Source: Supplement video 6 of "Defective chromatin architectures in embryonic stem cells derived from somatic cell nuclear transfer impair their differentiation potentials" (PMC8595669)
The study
The authors compare mouse embryonic stem cells derived from cloned (somatic cell nuclear transfer) blastocysts with those from fertilized blastocysts, looking at chromatin accessibility, 3D genome organization and differentiation. To test differentiation, cells are grown into embryoid bodies (EBs). Spontaneously contracting cells, which are cardiomyocytes developed from mesoderm, can be found in EBs after 7-12 days.

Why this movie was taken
It belongs to a test of one gene, Msc, reported to be involved in the development of various muscles. F40, a female line from a fertilized embryo, was made to overexpress Msc (Msc OE) and differentiated to day 10; matching movies show the F35 line with Msc OE and both lines with empty vector. This is a single-panel, transmitted-light view of one EB, with no fluorescent marker described. The frame interval and real duration are not given, and no clock is printed. The bar at lower right is labelled '100 像素' (100 pixels), so it gives no physical size.

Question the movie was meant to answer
Does this day 10 EB show any spontaneous contraction during the recording, and if so, where and how regularly?

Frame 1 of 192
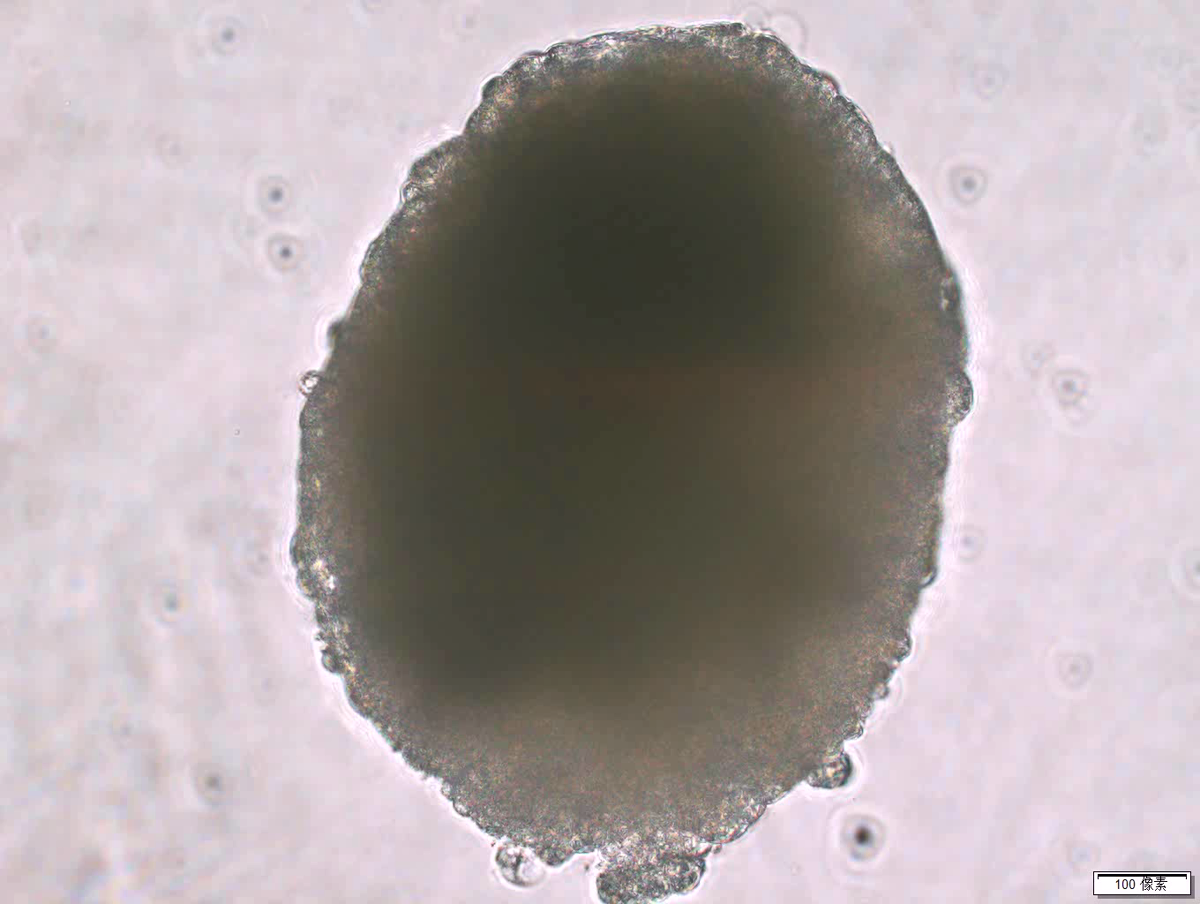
The embryoid body (EB) is a ball of differentiating mouse embryonic stem cells that, over ten days, can form derivatives of all three germ layers. At this stage it is a compact, ovoid tissue, so thick and cell-dense that its core blocks the transmitted light, and individual cells show only in the thinner rim. That rim is scalloped by rounded surface cells, with a few small cell clusters budding from or stuck to one end. The uneven opacity inside probably reflects differences in thickness and packing, perhaps with some dying cells in the poorly supplied core, but it does not identify cell types.

If mesoderm has produced cardiomyocytes, pacemaker-like cells among them would depolarize spontaneously, calcium would enter and be released from internal stores, and sarcomeres would shorten. Gap junctions would spread each beat to coupled neighbours, tugging repeatedly on the surrounding tissue. The experiment asks whether such beating tissue is present in F40 cells overexpressing Msc, a bHLH transcription factor gene linked to muscle development.

A single frame cannot show contraction. The EB looks intact, and the test is whether its rim or inner texture shifts and recoils repeatedly relative to the rest, rather than the whole body drifting. A deep focus could beat without visibly moving the edge.

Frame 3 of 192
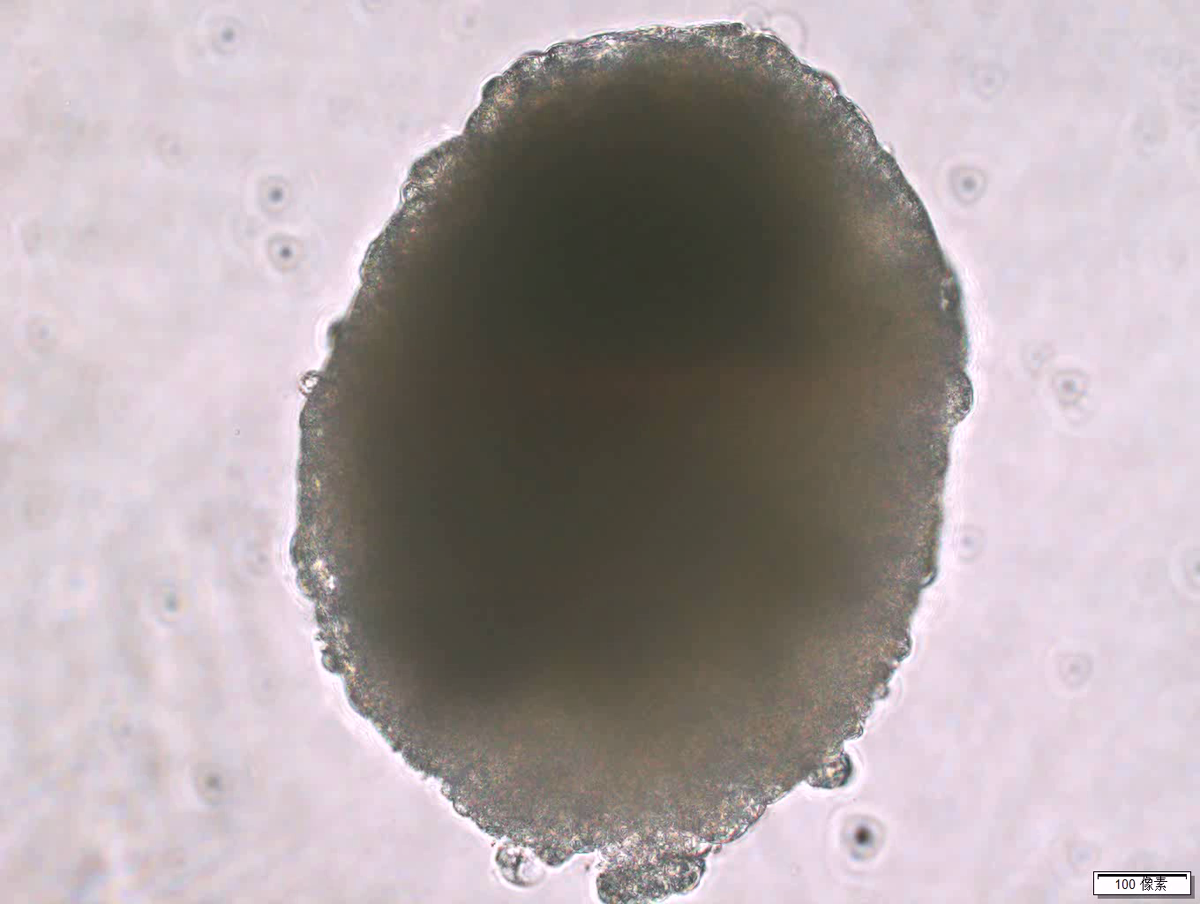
The EB shows no contraction over these three frames. Its scalloped rim, the surface cells along both flanks and the clusters at the budding end keep the same positions relative to one another, so no part of the tissue is visibly shortening or being pulled inward. The slight shift of tone in the opaque core has no matching movement at the edge and is at the level of compression noise, so it should not be read as a deep beat.

This says little yet about whether cardiomyocytes are present. Beating foci in other mouse EBs typically rest between contractions while their pacemaker-like cells slowly depolarize toward threshold. With the frame interval unknown, three frames could fall entirely within such a pause. Stillness here therefore fits either a quiescent EB or one between beats, and the unmoving rim now gives a baseline against which a later tug and recoil can be judged.

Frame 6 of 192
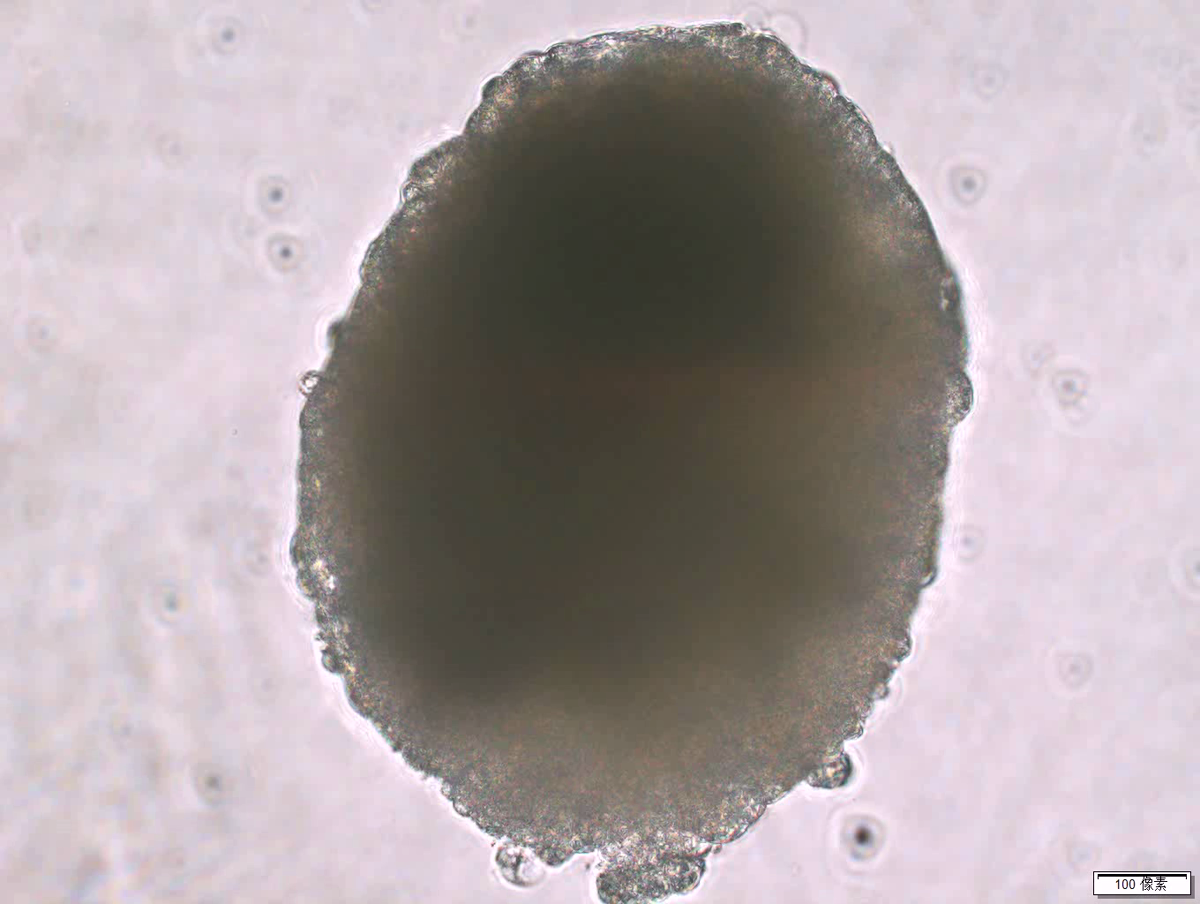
The EB remains mechanically quiet through frame 6. The rounded surface cells along its flanks, the gaps between them and the clusters at the budding end all hold their spacing, with no inward tug or recoil in any intervening frame. The largest differences are faint tonal flicker in the medium and along one flank, where the cells themselves do not move, so they do not indicate shortening.

The still run now covers six frames, which slightly extends the resting baseline. It makes continuous rapid beating strong enough to move the rim less likely, unless the frames are very closely spaced in time. It cannot separate an EB without working cardiomyocytes from one whose pacemaker-like cells are between beats, or from a small focus too deep or weak to pull on the visible rim. It also says nothing yet about the effect of Msc.

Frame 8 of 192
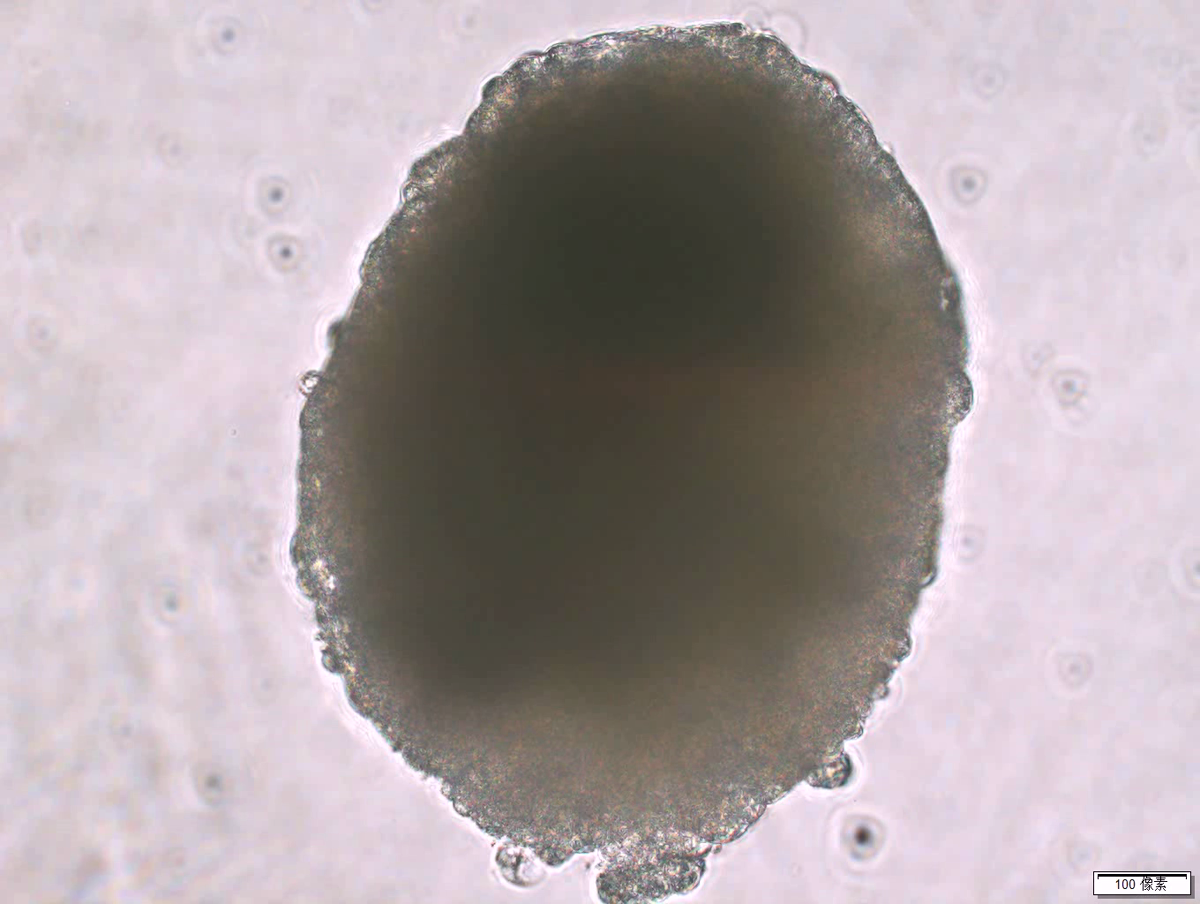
The EB is still not visibly contracting through frame 8. Along the flank, the small rounded cell attached to the surface keeps its position against the neighbouring rim cells, and the granular texture just beneath the edge does not slide or compress. The clusters at the budding end are equally still. The remaining differences are faint tonal changes in the medium and the opaque core, no larger than compression flicker.

That loosely attached cell is a useful local indicator, because a beat reaching the surface beneath it would probably carry it inward and back. Its stillness argues against a beat at that stretch of rim during these frames, but not against a weak focus buried in the core or a longer pause between beats. Eight of 192 frames, at an unknown interval, remain too short a sample to call the EB non-beating or to judge Msc overexpression.

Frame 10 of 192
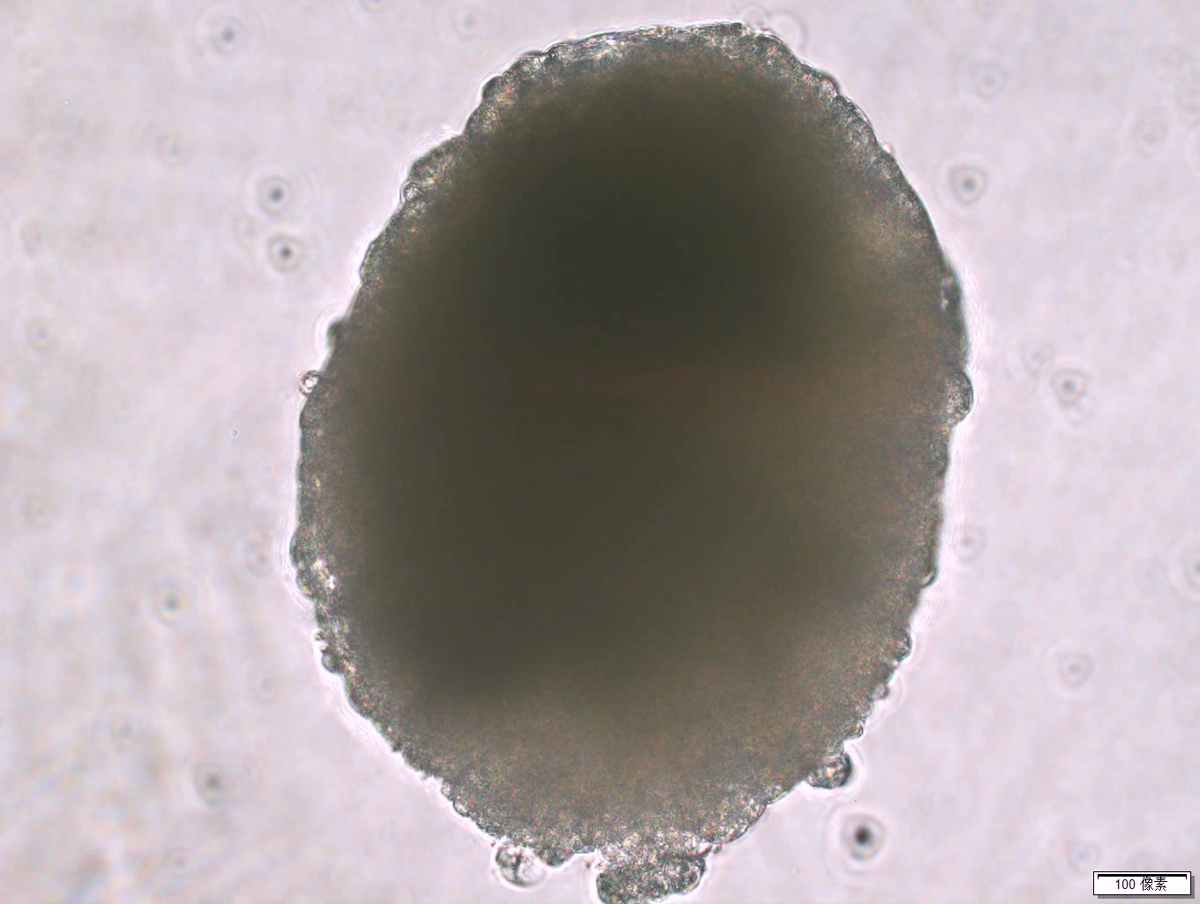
The EB remains mechanically quiet through frame 10, with no sign of cardiomyocytes shortening. The surface cells along the flank, the small attached cell and the granular tissue beneath them keep their spacing, and the budding clusters do not move. The opaque core changes slightly in tone and smoothness, but without any displacement of the neighbouring rim this matches compression and gives no evidence of a calcium-driven twitch inside.

The stillness covers both the flanks and the budding end, so no beat strong enough to pull on the visible rim occurred in these frames. A contracting focus could still be absent, resting between beats, or too deep and weakly coupled to the surface to be seen. With the frame interval unknown, ten frames cannot separate these possibilities, and any effect of Msc remains untested.

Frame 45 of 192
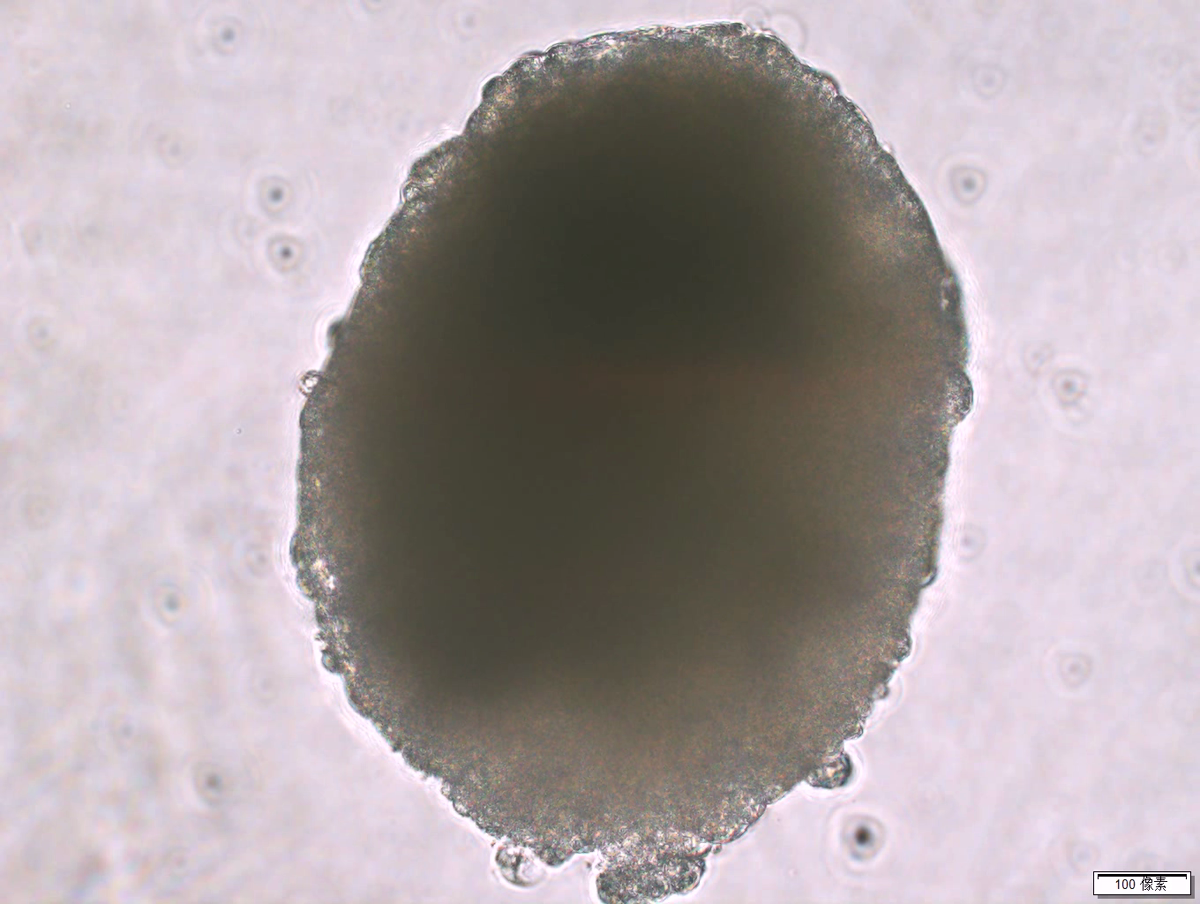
The EB still shows no contraction. All around the visible rim, the scalloped surface cells neither move inward nor recoil in any frame from 10 to 45, so no brief beat passed unnoticed there. The tone of the opaque interior comes and goes on a fixed ten-frame cycle without displacing the granular cells beside it, so this recurring change fits compression better than cardiomyocytes shortening.

One place is not inert. Inside the bulge on the flank, the granular contents slowly rearrange relative to one another while the bulge keeps its rounded outline, and the rim cells on either side change much less. This is gradual and does not recoil, so it is not a beat. Organelles or vesicles moving within living cells would look like this, but so might loosened contents in a dying cell, and nothing here separates the two.

The unchanged outline shows no compaction, spreading or shedding of cells. A frequently firing focus strong enough to pull on this rim now looks less likely, unless the frames are very closely spaced. Cardiomyocytes could still be absent, electrically quiet, or too few or too deep to deform the surface.

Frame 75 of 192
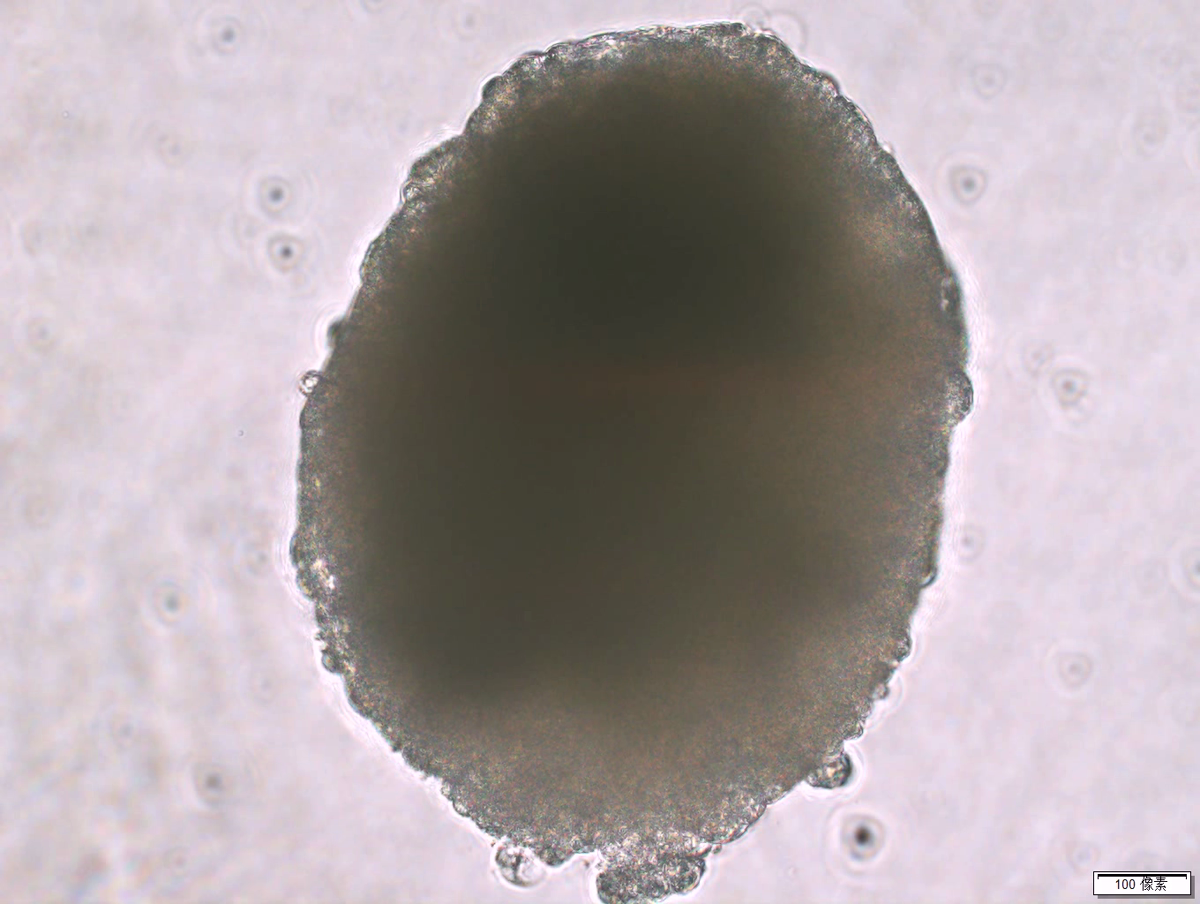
The EB still shows no contraction. In every frame from 45 to 75, the flank bulge, the small knob farther along the rim and the granular cells between them keep their spacing, and the rest of the visible rim is equally still. The faint graininess and tone of the opaque interior come and go in a fixed cycle. A contracting focus should drag texture toward itself and release it, and here nothing is displaced, so this rhythm is better explained by video compression than by cardiomyocytes beating.

Inside the flank bulge, the granules go on slowly changing their arrangement, more than in neighbouring rim tissue. The bulge as a whole is not tugged, so this is local movement of cell contents or a small change of cell shape, and not the pull of muscle.

A regular beat reaching this rim is now less likely still. The EB also keeps its outline and its loosely attached clusters, so there is no sign of slow, sustained shortening either. A silent or absent cardiomyocyte population, or a focus too deep or weak to see, all remain possible.

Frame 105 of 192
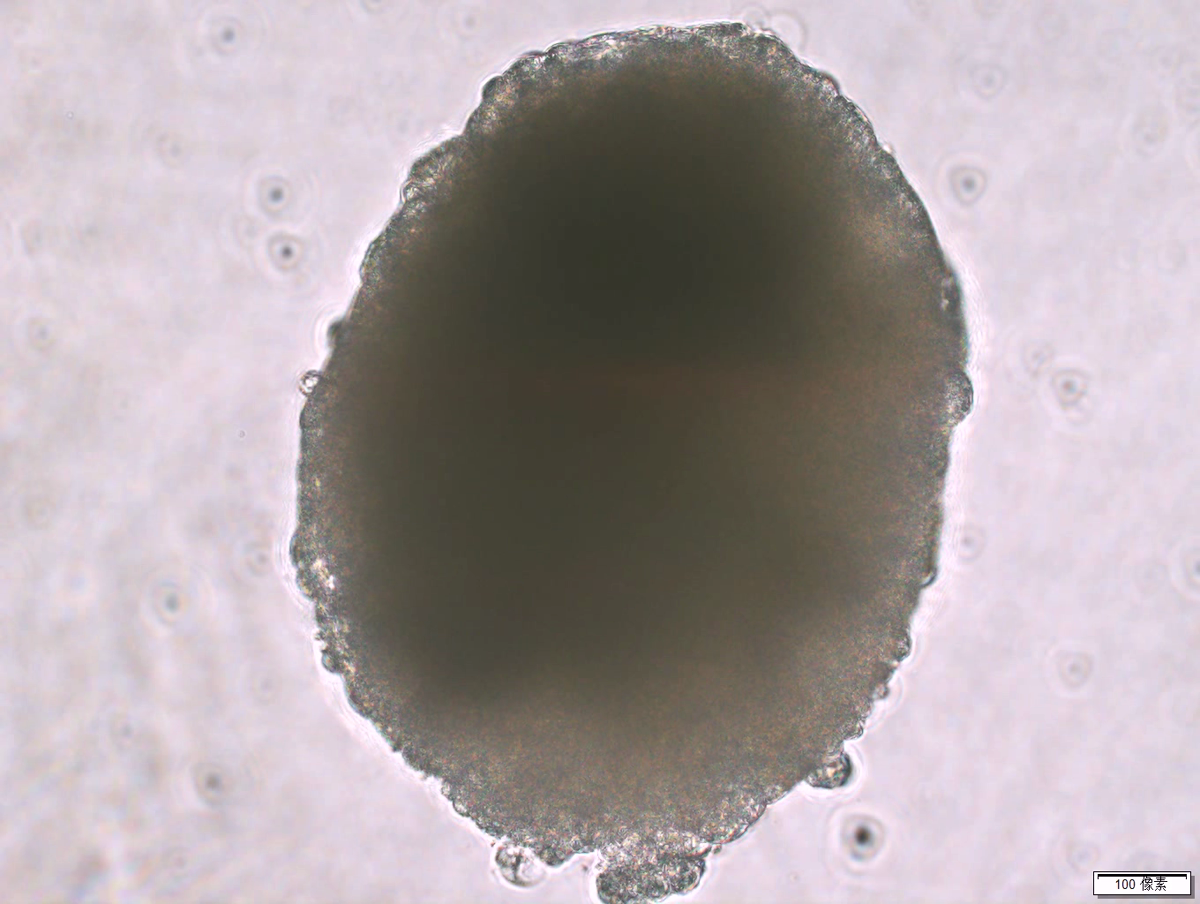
The EB is still not visibly contracting, and its outline at frame 105 matches frame 75. In every frame between them, the flank bulge and nearby rim cells hold their spacing, as does the rest of the visible rim. The lighter, less opaque patch just inside that flank also keeps its place against the rim. Because light passes through this patch, it offers a view slightly deeper than the surface cells, and a beating focus nearby would probably shift or squeeze it and then let it recoil. Only the tone of the opaque interior fluctuates, with no displacement, so it still fits compression and not a calcium-driven twitch.

The granules inside the flank bulge change little more than those of the neighbouring rim over this stretch, so their earlier rearrangement has slowed and shows no rhythm.

More than half the recording has now passed without a beat anywhere on the visible rim. Regular beating that reaches it is therefore increasingly unlikely, though a weak focus hidden in the core would escape notice. Cardiomyocytes that are present but electrically silent would look the same as none at all.

